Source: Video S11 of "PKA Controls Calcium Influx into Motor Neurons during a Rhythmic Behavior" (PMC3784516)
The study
The authors alter PKA and voltage-gated calcium channels in C. elegans and examine the defecation motor program, a behaviour repeated about every 50 s in wild type that includes a posterior body wall muscle contraction (pBoc) and an enteric muscle contraction (Exp). They image calcium in DVB, a GABAergic motor neuron in the tail that innervates the enteric muscles.

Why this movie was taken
It shows a young adult egl-19(n582); unc-2(lj1) double mutant (two voltage-gated calcium channel genes) that also expresses constitutively active PKA in GABAergic neurons (vjIs102). GCaMP3 (vjIs64; green, brighter when calcium rises) is expressed in DVB. The live worm is on food, without anaesthetic; the channel mutations almost completely paralyse it. Single panel, widefield fluorescence, 40× oil objective, 4 frames per second; printed clock 00:02:09.819 to 00:02:34.860, about 25 s of a 250 s recording. No scale bar.

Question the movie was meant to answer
In this genotype, does GCaMP3 fluorescence in DVB change during the filmed part of a defecation cycle, and if so where, when and for how long, and are any muscle contractions visible?

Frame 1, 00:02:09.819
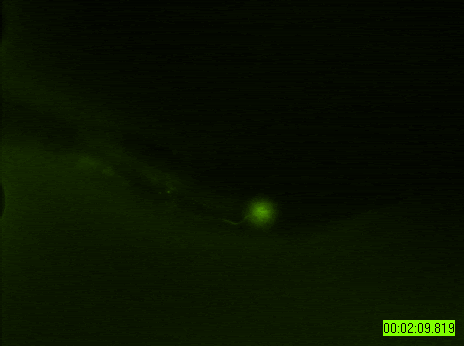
DVB, a GABAergic motor neuron in the tail, is the last neural relay of the defecation motor program. In other work, calcium oscillations in the intestine set the roughly 50 s rhythm. The gut triggers pBoc by releasing protons onto the posterior body wall muscle, and a few seconds later its peptide signal NLP-40 acts on the receptor AEX-2 on DVB. DVB then fires a calcium transient and releases GABA, which here is excitatory and makes the enteric muscles contract (Exp). AEX-2 is thought to signal through cAMP and PKA. This worm has PKA locked on in its GABAergic neurons but carries mutations in EGL-19 (L-type) and UNC-2 (P/Q-type), so the experiment asks whether active PKA can still drive calcium entry in DVB when these channels are impaired.

At the start DVB gives a moderate, steady-looking GCaMP3 signal in its rounded soma, and a thin neurite leaves it, probably toward the preanal ventral cord. The faint spots and haze farther along the body could be distal neurite or gut autofluorescence. One frame cannot separate resting calcium from reporter abundance, so I take this as a provisional baseline. The cycle phase is unknown, and no contraction can be judged yet.

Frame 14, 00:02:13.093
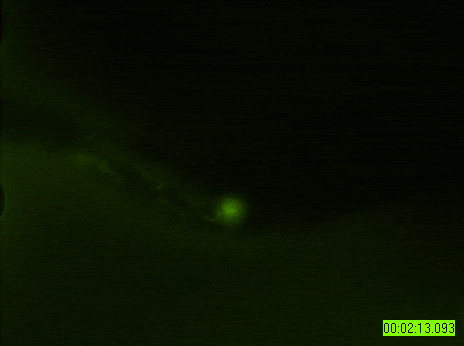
The posterior body wall muscles now appear to shorten the tail, most likely the start of pBoc. DVB holds still until about 2:12.5, then within roughly half a second its soma is pulled toward the head. The faint spots ahead of it shift much less and the haze farther forward barely moves, so the tissue between them is compressed and the proximal neurite looks shortened and bent. Whole-body sliding would move all of these together, and locomotion is unlikely in a nearly paralysed worm.

In other work, pBoc is driven by gut protons acting on muscle, without neuronal input. The muscle can evidently still shorten with EGL-19 impaired, probably because n582 only reduces channel function.

GCaMP3 in the DVB soma shows no clear rise before or during this movement, which supports the baseline. If this is pBoc, the cycle phase is now known, and a wild-type DVB transient would be due in a few seconds.

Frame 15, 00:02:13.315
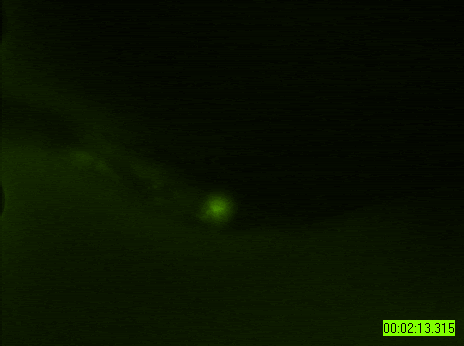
The posterior body wall muscles are still shortening the tail, so this is one continuing contraction rather than a twitch that has already relaxed. In about 0.2 s the DVB soma is drawn farther toward the head, the faint spots midway along the body follow by only about a third of that distance, and the more anterior ones move less still. This gradient fits muscle compressing the tissue between them and strengthens the pBoc reading. The residual EGL-19 activity in n582, perhaps with calcium released from internal stores, probably sustains the force.

DVB itself appears to be carried passively. GCaMP3 in its soma stays close to the earlier level, with no clear rise, so there is no sign yet that active PKA is driving calcium entry. The proximal neurite is no longer resolved, most likely because the moving tail blurred or left focus, so its calcium cannot be judged here. In wild type the DVB transient would come only seconds after pBoc, so silence at this point does not yet indicate a defect.

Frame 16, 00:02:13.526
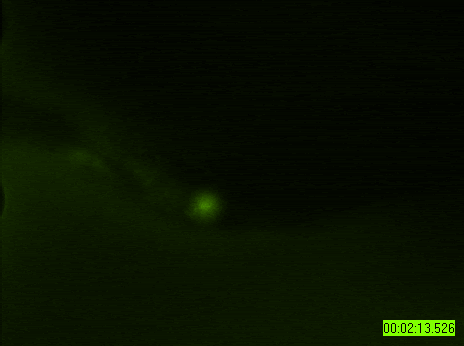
The posterior body wall muscles keep shortening the tail, about a second after the pull began, so this is sustained force development, as expected for pBoc. DVB's soma is drawn farther toward the head. The faint spots midway along the body now follow by about two thirds of that distance, and the more anterior ones by about a quarter. Tissue in front of DVB is therefore still being compressed, but the mid-body spots follow a larger share of the pull than before. Probably the slack near the tail is being used up, or muscle farther forward is being recruited; the frames cannot separate these.

GCaMP3 in the DVB soma stays near baseline, and its slightly softer outline fits a small focus change better than calcium entry. Locked-on PKA has therefore not produced a detectable somatic rise during this stage of the contraction. The gut's NLP-40 signal would normally reach DVB later, so the decisive window is still ahead.

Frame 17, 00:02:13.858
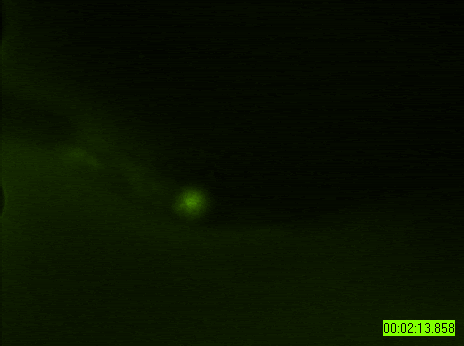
The posterior body wall muscles are still shortening, so the presumed pBoc has not yet peaked or begun to relax. Over about 0.3 s DVB's soma is drawn farther toward the head. The faint mid-body spots now follow by nearly nine tenths of that distance and the more anterior ones by about a third, though their blurred edges make these fractions approximate. The tissue right ahead of DVB is therefore close to its shortest, and most of the compression has moved forward, between the mid-body and more anterior spots. Force passed on through stiffening tissue could explain this as well as recruitment of more anterior muscle.

DVB's GCaMP3 signal stays near baseline. The soma looks slightly broader and softer without a clearly brighter centre, which fits a focus shift during the movement better than calcium entry. Locked-on PKA has thus not produced a detectable somatic rise about 1.3 s into the contraction. That is still early for the gut-triggered transient, and the neurite remains unresolved, so a local calcium change there cannot be excluded.

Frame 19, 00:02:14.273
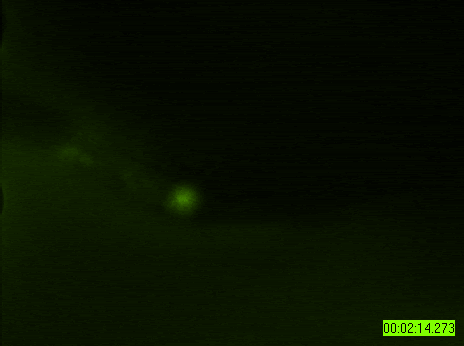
The posterior body wall muscles are still shortening, but the contraction is slowing and is probably nearing its peak. DVB's soma is drawn farther toward the head, with most of the movement in the first half of this 0.4 s interval. The mid-body spots now follow by roughly nine tenths of that distance, and by the end they keep pace with the soma. The tissue between them is therefore hardly compressing any more and moves almost as one block. Probably the region next to DVB is near its shortest and the remaining force hauls it forward, but slight sliding of the whole tail could add to this. Relaxation has not begun.

GCaMP3 in the DVB soma shows no rise and may be marginally dimmer, a difference small enough for defocus. About 1.8 s after the pull began, DVB shows no detectable somatic calcium entry despite locked-on PKA. In freely moving worms the steps driven by AVL and DVB follow pBoc by about 3 s (PMC10349088), and in a wild-type worm filmed in the same study DVB fires only about 6 s after the pull begins, so this silence is not yet informative.

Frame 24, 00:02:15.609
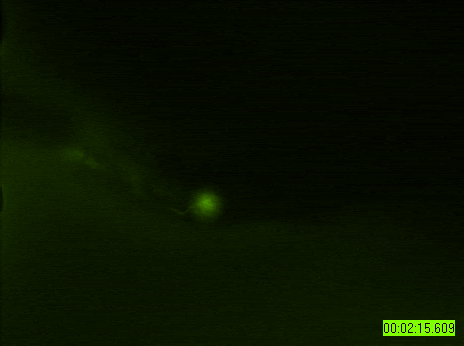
The posterior body wall muscles have peaked and begun to relax, completing the shortening phase of the presumed pBoc. DVB's soma stays almost still until about 2:15.1, then moves back toward the tail at a fairly steady pace. The mid-body spots follow by only about a fifth of that distance, so the tissue next to DVB is re-extending first. This gradient fits muscle relaxation with elastic recoil of the cuticle and compressed tissue better than whole-body sliding. I see no separate abrupt movement that would indicate Exp.

DVB's proximal neurite is visible again, probably because it is refocused, and keeps the bend it had before the contraction, so the curve is part of its resting shape. The soma's centre is slightly brighter than at peak shortening, but it sharpens at the same time, so refocusing is the simpler explanation. About 3 s after the pull began, there is no clear calcium rise despite locked-on PKA. In the wild-type worm filmed in the same study DVB fires only about 6 s after the pull begins, so the real test still lies ahead.

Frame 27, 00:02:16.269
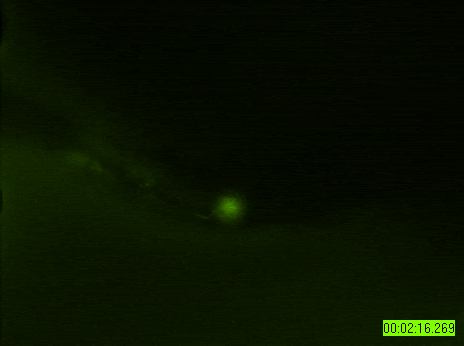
The posterior body wall muscles keep relaxing and the tail re-extends at a fairly steady pace. DVB's soma moves smoothly toward the tail, slightly faster at the end. The mid-body spots follow by a little over half that distance overall, lagging at first and nearly keeping pace later, while the more anterior spots follow by roughly a quarter. Lengthening therefore spreads forward from the tail, as expected if muscle tension falls and the cuticle and compressed tissue recoil. No abrupt second movement interrupts this recovery, so I still see no Exp.

DVB's GCaMP3 signal stays near its earlier level in the soma, and the thin, curved neurite does not brighten either. The clearer mid-body spots probably reflect refocusing. About 3.8 s after the pull began, neither part of DVB has responded despite locked-on PKA. Because a wild-type DVB filmed in the same study fires only about 6 s after the pull begins, this silence does not yet argue for or against a channel defect.

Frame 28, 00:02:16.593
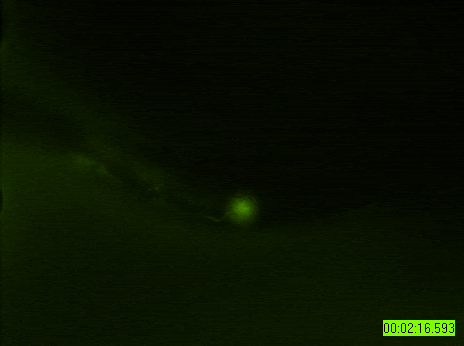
The posterior body wall muscles are still relaxing, and the tail continues to lengthen without a pause. Over about 0.3 s DVB's soma moves farther toward the tail. The mid-body spots follow by roughly two thirds to three quarters of that distance and the more anterior ones by about half, so re-extension is reaching farther forward. The proximal neurite travels with the soma and keeps its resting curve, so the tissue right beside DVB hardly lengthens in this interval and most of the stretching occurs ahead of it.

DVB's GCaMP3 signal shows no clear rise in the soma. The neurite can now be followed back to the soma, most likely through better focus, since the soma does not brighten with it. There is no abrupt movement suggesting Exp. At about 4.1 s after the pull began, DVB remains silent despite locked-on PKA, which is still within the delay seen in wild type under the same filming conditions.

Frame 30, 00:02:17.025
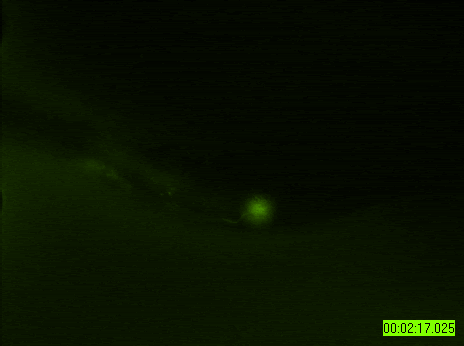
The posterior body wall muscles are still relaxing at a steady pace, and re-extension now involves tissue well ahead of DVB. Over about 0.4 s DVB's soma moves farther toward the tail. The mid-body spots follow by roughly four fifths of that distance and the more anterior ones by about two thirds, a larger share than before. The stretch nearest DVB has therefore probably regained most of its length and is carried back by lengthening farther forward, although slight sliding of the whole tail could add to this. The proximal neurite travels with the soma and keeps its resting curve.

DVB's GCaMP3 signal shows no clear rise in the soma or visible neurite, and no abrupt movement suggests Exp. About 4.5 s after the pull began, DVB is still silent, so locked-on PKA alone does not hold it active. This remains earlier than the roughly 6 s delay of a wild-type DVB filmed in the same study, so it says nothing yet about whether calcium entry fails without full EGL-19 and UNC-2 function.

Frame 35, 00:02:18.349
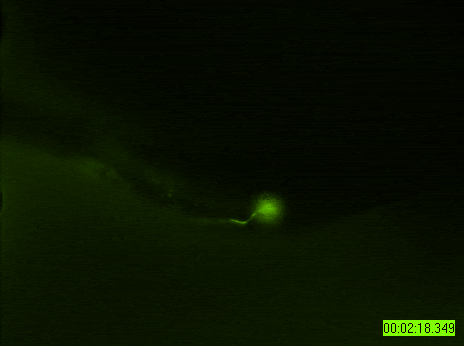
DVB is now starting a calcium transient, so calcium can enter despite both channel mutations. Until about 2:17.8 its soma moves slowly tailward with GCaMP3 near baseline. By 2:18.0, about 5.5 s after the pull began, the proximal neurite is roughly three times brighter and its signal extends farther forward, while the soma has gained only about a seventh; the soma brightens clearly by 2:18.35. Defocus is unlikely, since the soma's outline does not sharpen.

The neurite's lead suggests entry there first, although its small volume would also make calcium rise faster. The delay is close to the roughly 6 s of a wild-type worm filmed in the same study, so the gut probably still times the event, through NLP-40 and perhaps the AVL neuron, which is coupled to DVB by INX-1 gap junctions (PMC9120479). Residual EGL-19 or another channel probably carries the entry.

In the last third of a second the mid-body and more anterior spots shift abruptly headward by about a third of a soma diameter, while DVB barely moves and the haze farther forward lags. pBoc moved DVB most, so this looks more like a weak pull by enteric muscle just ahead of DVB. It is far from a full Exp, which in wild type jerks DVB itself.

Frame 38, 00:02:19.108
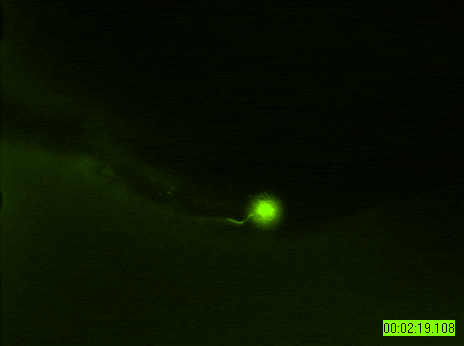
DVB's calcium transient is now building strongly in the soma. GCaMP3 rises step by step over about 0.8 s, most steeply at the end, until the soma's centre is saturated, so the true peak may be underestimated. The soma holds its shape and brightens far more than the neurite, which refocusing would not explain.

The proximal neurite has stopped rising and is slightly dimmer. Its calcium has therefore probably peaked first, while the larger soma is still filling through its own channels, spread from the neurite or release from internal stores. GCaMP3's response time could lengthen the lag.

About 6.6 s after the pull began, DVB can clearly mount a large response despite the EGL-19 and UNC-2 mutations. Locked-on PKA may enable it: in one cycle of the double mutant without it, filmed in the same study, the neurite flickers only weakly and the soma stays flat.

The mid-body spots edge a little farther headward and do not spring back, while the more anterior tissue catches up, so the pull that began at onset is held and spreads forward. DVB drifts only slightly headward. A slow, sustained contraction fits this better than the quick twitch of a normal Exp.

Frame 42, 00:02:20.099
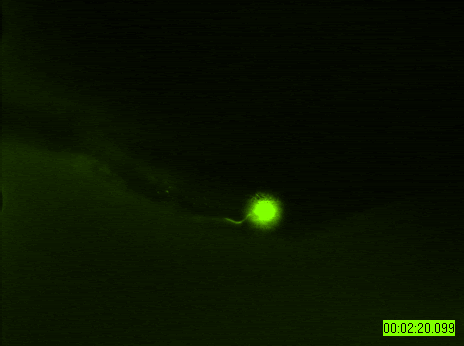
DVB is still loading its soma with calcium about 2 s after onset, so entry or release is outpacing clearance by pumps and exchangers. The saturated part of the soma's GCaMP3 signal more than doubles in area and the glow around it brightens too, while the neurite stays sharp, which fits a real rise rather than defocus. Saturation hides the true peak and the rate of rise. Indicator lag alone is unlikely to stretch the climb this long, so calcium is probably still being supplied through residual EGL-19, other channels or internal stores.

The proximal neurite stays lit but gains nothing, so the continuing increase is somatic and the neurite is near a plateau or slowly declining.

DVB and the mid-body spots drift only slightly headward together, so the tissue ahead of DVB keeps its headward shift without the quick jerk of a normal Exp. In other work egl-19; unc-2 double mutants lose expulsion altogether (PMC9120479). Transmitter release may be weak without UNC-2, or the enteric muscles may respond poorly because they also carry the EGL-19 mutation; PKA is activated only in the neurons.

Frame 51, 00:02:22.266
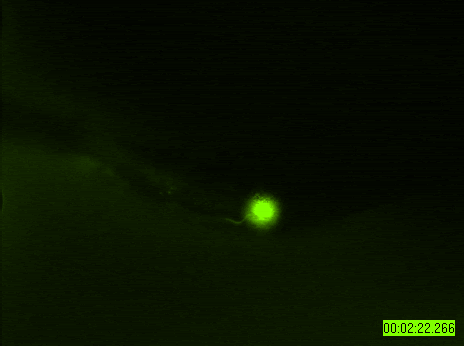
DVB has passed the peak of its calcium transient and is starting to clear calcium, about 4.4 s after onset. The proximal neurite declines first: it stays bright until about 2:21.1, then dims step by step to less than half, and its faint forward extension fades. The soma's saturated GCaMP3 area is largest at about 2:20.3 to 2:20.8 and shrinks by more than a third by the end, so the somatic peak probably falls there, although saturation hides its exact time. The soma and neurite keep their outlines, so defocus is a weaker explanation.

The thin neurite has a high surface-to-volume ratio, so membrane pumps and exchangers should empty it faster than the soma. Entry has probably slowed or stopped. The neurite has stayed more than half bright for about 3.5 s, against little over 1 s in a wild-type worm filmed in the same study, so the event may be prolonged here. That calcium falls at all shows that locked-on PKA does not hold DVB permanently active; the gut signal probably still times the event.

The tissue ahead of DVB begins to ease slowly back toward the tail, while the soma drifts slightly headward; there is no Exp-like twitch.

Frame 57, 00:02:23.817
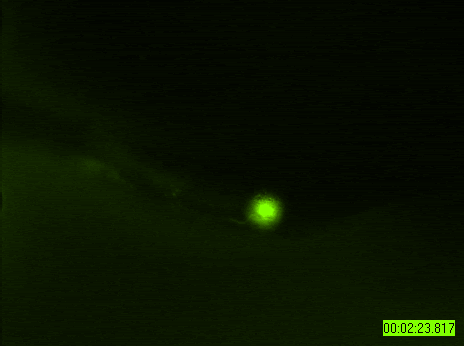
DVB keeps clearing calcium, about 5.8 s after its transient began, and the soma has now joined the neurite in a clear decline. The saturated core of its GCaMP3 signal shrinks steadily while the soma's overall outline changes much less, which fits falling calcium better than a loss of focus. The proximal neurite fades to about its level before onset, supporting earlier clearance there. The smooth decline without a second rise suggests that entry has largely ended and that pumps and exchangers now dominate. The soma still has a saturated core, so it remains well above baseline despite the lead of the neurite.

Late in the interval, the mid-body spots drift slowly tailward by a little more than DVB does, undoing part of the headward shift that began with the transient. Probably the weak, sustained pull on the tissue ahead of DVB is relaxing as DVB's calcium falls, although slow sliding of the worm could add to this. It is too gradual to be an Exp twitch.

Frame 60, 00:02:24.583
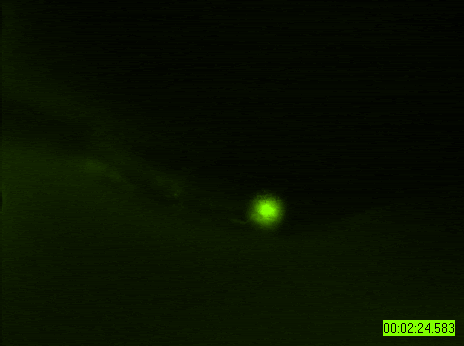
DVB continues to clear calcium, about 6.6 s after its transient began, with no sign of renewed entry. The saturated core of the soma's GCaMP3 signal shrinks by more than half in 0.8 s while the soma's overall width changes much less, so the fall is real. The soma's centre is still saturated and therefore well above the baseline seen before onset. Probably pumps and exchangers are working through the soma's large calcium load; a small residual entry that slows the decline cannot be excluded.

The proximal neurite is now just a faint trace. The mid-body spots also soften slightly, so a small focus change may add to its latest dimming, and this step is weaker evidence for clearance than the earlier ones.

The mid-body spots complete a small tailward drift, with DVB moving less, and have now recovered most of the headward shift that came with the transient's onset. The tail tissue has therefore nearly relaxed, and no Exp-like twitch appears as the transient fades.

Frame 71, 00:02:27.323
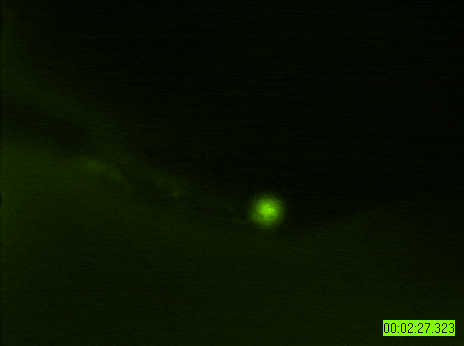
DVB's soma has now cleared enough calcium for its GCaMP3 signal to drop out of saturation, about 9.3 s after the transient began. The bright core shrinks gradually, then gives way in the last second to a graded centre while the soma's width hardly changes. The mid-body spots and faint neurite stay as clear as before, so defocus is an unlikely cause. The soma is still well above its resting level, by a little over half.

The neurite shows little further loss and is probably near rest. The soma's decline has no second rise, so pumps and exchangers still outpace any remaining entry. In other work GCaMP indicators lose their fluorescence at about 1 to 5 per second once calcium falls (PMC4630588). Most of this slow decay therefore probably reflects the soma's large calcium load, with lingering entry or store release possible. Locked-on PKA might prolong it: the soma also decays over many seconds in a PKA-active worm with intact channels filmed in the same study, but one worm is not proof.

DVB and the mid-body spots hold almost still, so no Exp or body wall contraction is visible.

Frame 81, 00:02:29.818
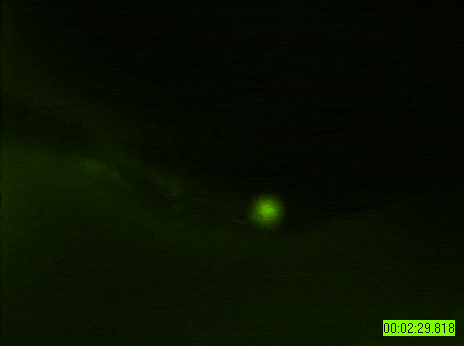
DVB's soma is still clearing calcium, about 11.8 s after its transient began. With the GCaMP3 signal out of saturation, the fall can be read directly: the soma's centre dims gradually and smoothly over 2.5 s while its width and position hardly change. The mid-body spots do not fade with it, and DVB's baseline was roughly steady for several seconds before onset, so defocus or bleaching explains this poorly.

The slow decline probably means that pumps and exchangers are only modestly outpacing calcium leaking from stores or still entering the soma. The neurite stays a faint trace with no new brightening, which argues against renewed firing. Locked-on PKA thus allows DVB to return toward rest after a single event in the cycle so far, though this movie alone cannot tell whether it lengthens recovery.

The tail is motionless, so neither Exp nor a second body wall contraction accompanies this late phase.

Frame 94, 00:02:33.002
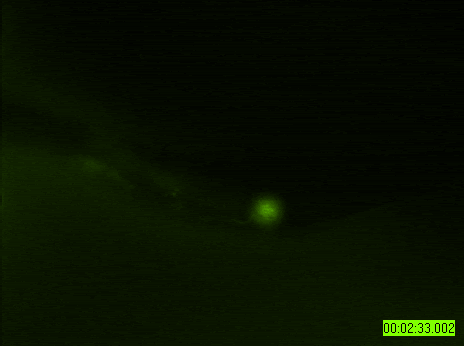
DVB's soma is still clearing calcium about 15 s after its transient began, but the fall is now shallow. GCaMP3 dims smoothly across the cell over about 3 s, with no change in width or position, and comes within about a tenth of its level before onset. Calcium extrusion naturally slows as calcium nears rest, so this probably marks the last part of recovery; a small leak or residual entry could also hold it up.

The proximal neurite remains a thin trace without brightening, so there is no renewed entry there.

The tail stays still, with no Exp or body wall contraction. Only about 20 s have passed since the presumed pBoc began, so at the wild-type period of about 50 s the next cycle would not be due, and DVB's quiet is expected if the gut times it. Another recording of this genotype shows a spike between cycles, however, so the quiet here does not mean that locked-on PKA never triggers DVB out of phase.

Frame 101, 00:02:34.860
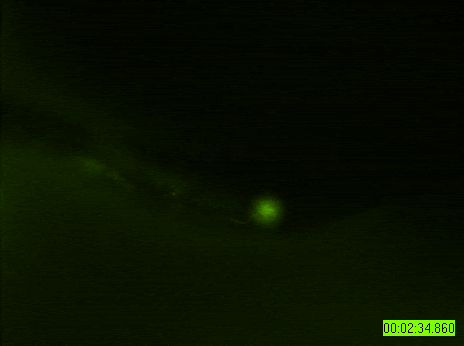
DVB has almost stopped changing, about 17 s after its transient began. Over the last 1.9 s the soma's GCaMP3 signal falls at most marginally, no more than the flicker between frames, and ends within about a tenth of its pre-onset level, so extrusion now nearly balances leak and any residual entry. The proximal neurite is slightly clearer where it joins the soma, but with no somatic rise, a small focus change explains this better than new entry. The tail stays still.

Over the whole clip, DVB makes one large calcium transient. It starts in the neurite about 5.5 s after the presumed pBoc began, fills the soma over about 2.5 s and takes more than 10 s to decay. No full Exp follows; the tissue ahead of DVB shifts headward at onset, holds and relaxes over about 6 s, probably a weak enteric contraction. Calcium can therefore rise in DVB despite both channel mutations. Locked-on PKA probably helps, because single cycles of the double mutant without it, filmed in the same study, show a weak neurite signal or none, but proof needs many cycles.

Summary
DVB relays the gut's rhythmic signal to the enteric muscles. In other work, gut NLP-40 acts on AEX-2, probably through cAMP and PKA, to trigger calcium entry and excitatory GABA release. DVB first rests at a moderate GCaMP3 level. From about 2:12.5 the posterior body wall muscles shorten the tail, most likely pBoc, and drag DVB headward by more than two soma diameters. Shortening is slowing by 2:14.3, and the tail re-extends from about 2:15.1 to 2:17.8. DVB's GCaMP3 shows no clear rise throughout.

The proximal neurite lights up by 2:18.0, ahead of the soma, which saturates the signal by 2:19.1 and probably peaks near 2:20.3–2:20.8. The neurite dims from about 2:21.1. The soma leaves saturation by 2:27.3 and by 2:34.9 is within about a tenth of its earlier level. DVB therefore makes one transient after the contraction, although PKA is locked on. Its delay of about 5.5 s is close to the roughly 6 s of a wild-type worm filmed in the same study, so the gut probably still supplies the timing, but its signal is not imaged.

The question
Yes. GCaMP3 rises in DVB's proximal neurite and soma, starting about 5.5 s after the presumed pBoc began (2:18.349). The neurite stays more than half bright for about 3.5 s, against little over 1 s in the wild-type movie; the soma stays elevated for more than 10 s, is still saturated at 2:23.817 and is near baseline at 2:34.860. One posterior contraction is visible (2:14.273 against 2:09.819). No full Exp follows: DVB is not jerked headward as it is in wild type. The tissue just ahead of DVB does shift headward within about a third of a second of onset, holds for about 3 s and relaxes by 2:24.6, which is probably a weak, slow enteric contraction.

The movie answers clearly for calcium and only partly for muscle, because the enteric muscles are not labelled. In single cycles filmed without vjIs102, the double mutant shows a weak neurite signal with a flat soma, or no spike. Active PKA therefore probably strengthens and lengthens the transient, but one cycle per worm cannot prove it.

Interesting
1. DVB's neurite rises and falls before its soma. Calcium may enter there first, near release sites, or the thin process may simply fill and empty faster. The order is fairly certain, the cause is not. Faster imaging with a membrane-targeted calcium sensor and local channel knockdown could separate these.

2. DVB's soma takes over 10 s to recover, longer than GCaMP3 unbinding should need. Lingering entry, store release or weak extrusion could explain it. A PKA-active worm with intact channels also shows a slow somatic decay, while the wild-type soma rises little, so a link to PKA is plausible but unproven. Decay could be compared over many cycles with and without vjIs102, and in ryanodine (unc-68) or IP3 (itr-1) receptor mutants.

3. DVB is hauled through the contraction without a somatic rise, so stretch or compression alone probably does not excite it here. Its neurite is curved before, and again after, the contraction; the curve may be a strain reserve. I am moderately sure, though the neurite blurred during shortening. Volumetric imaging during contractions evoked optogenetically in muscle could test both ideas.

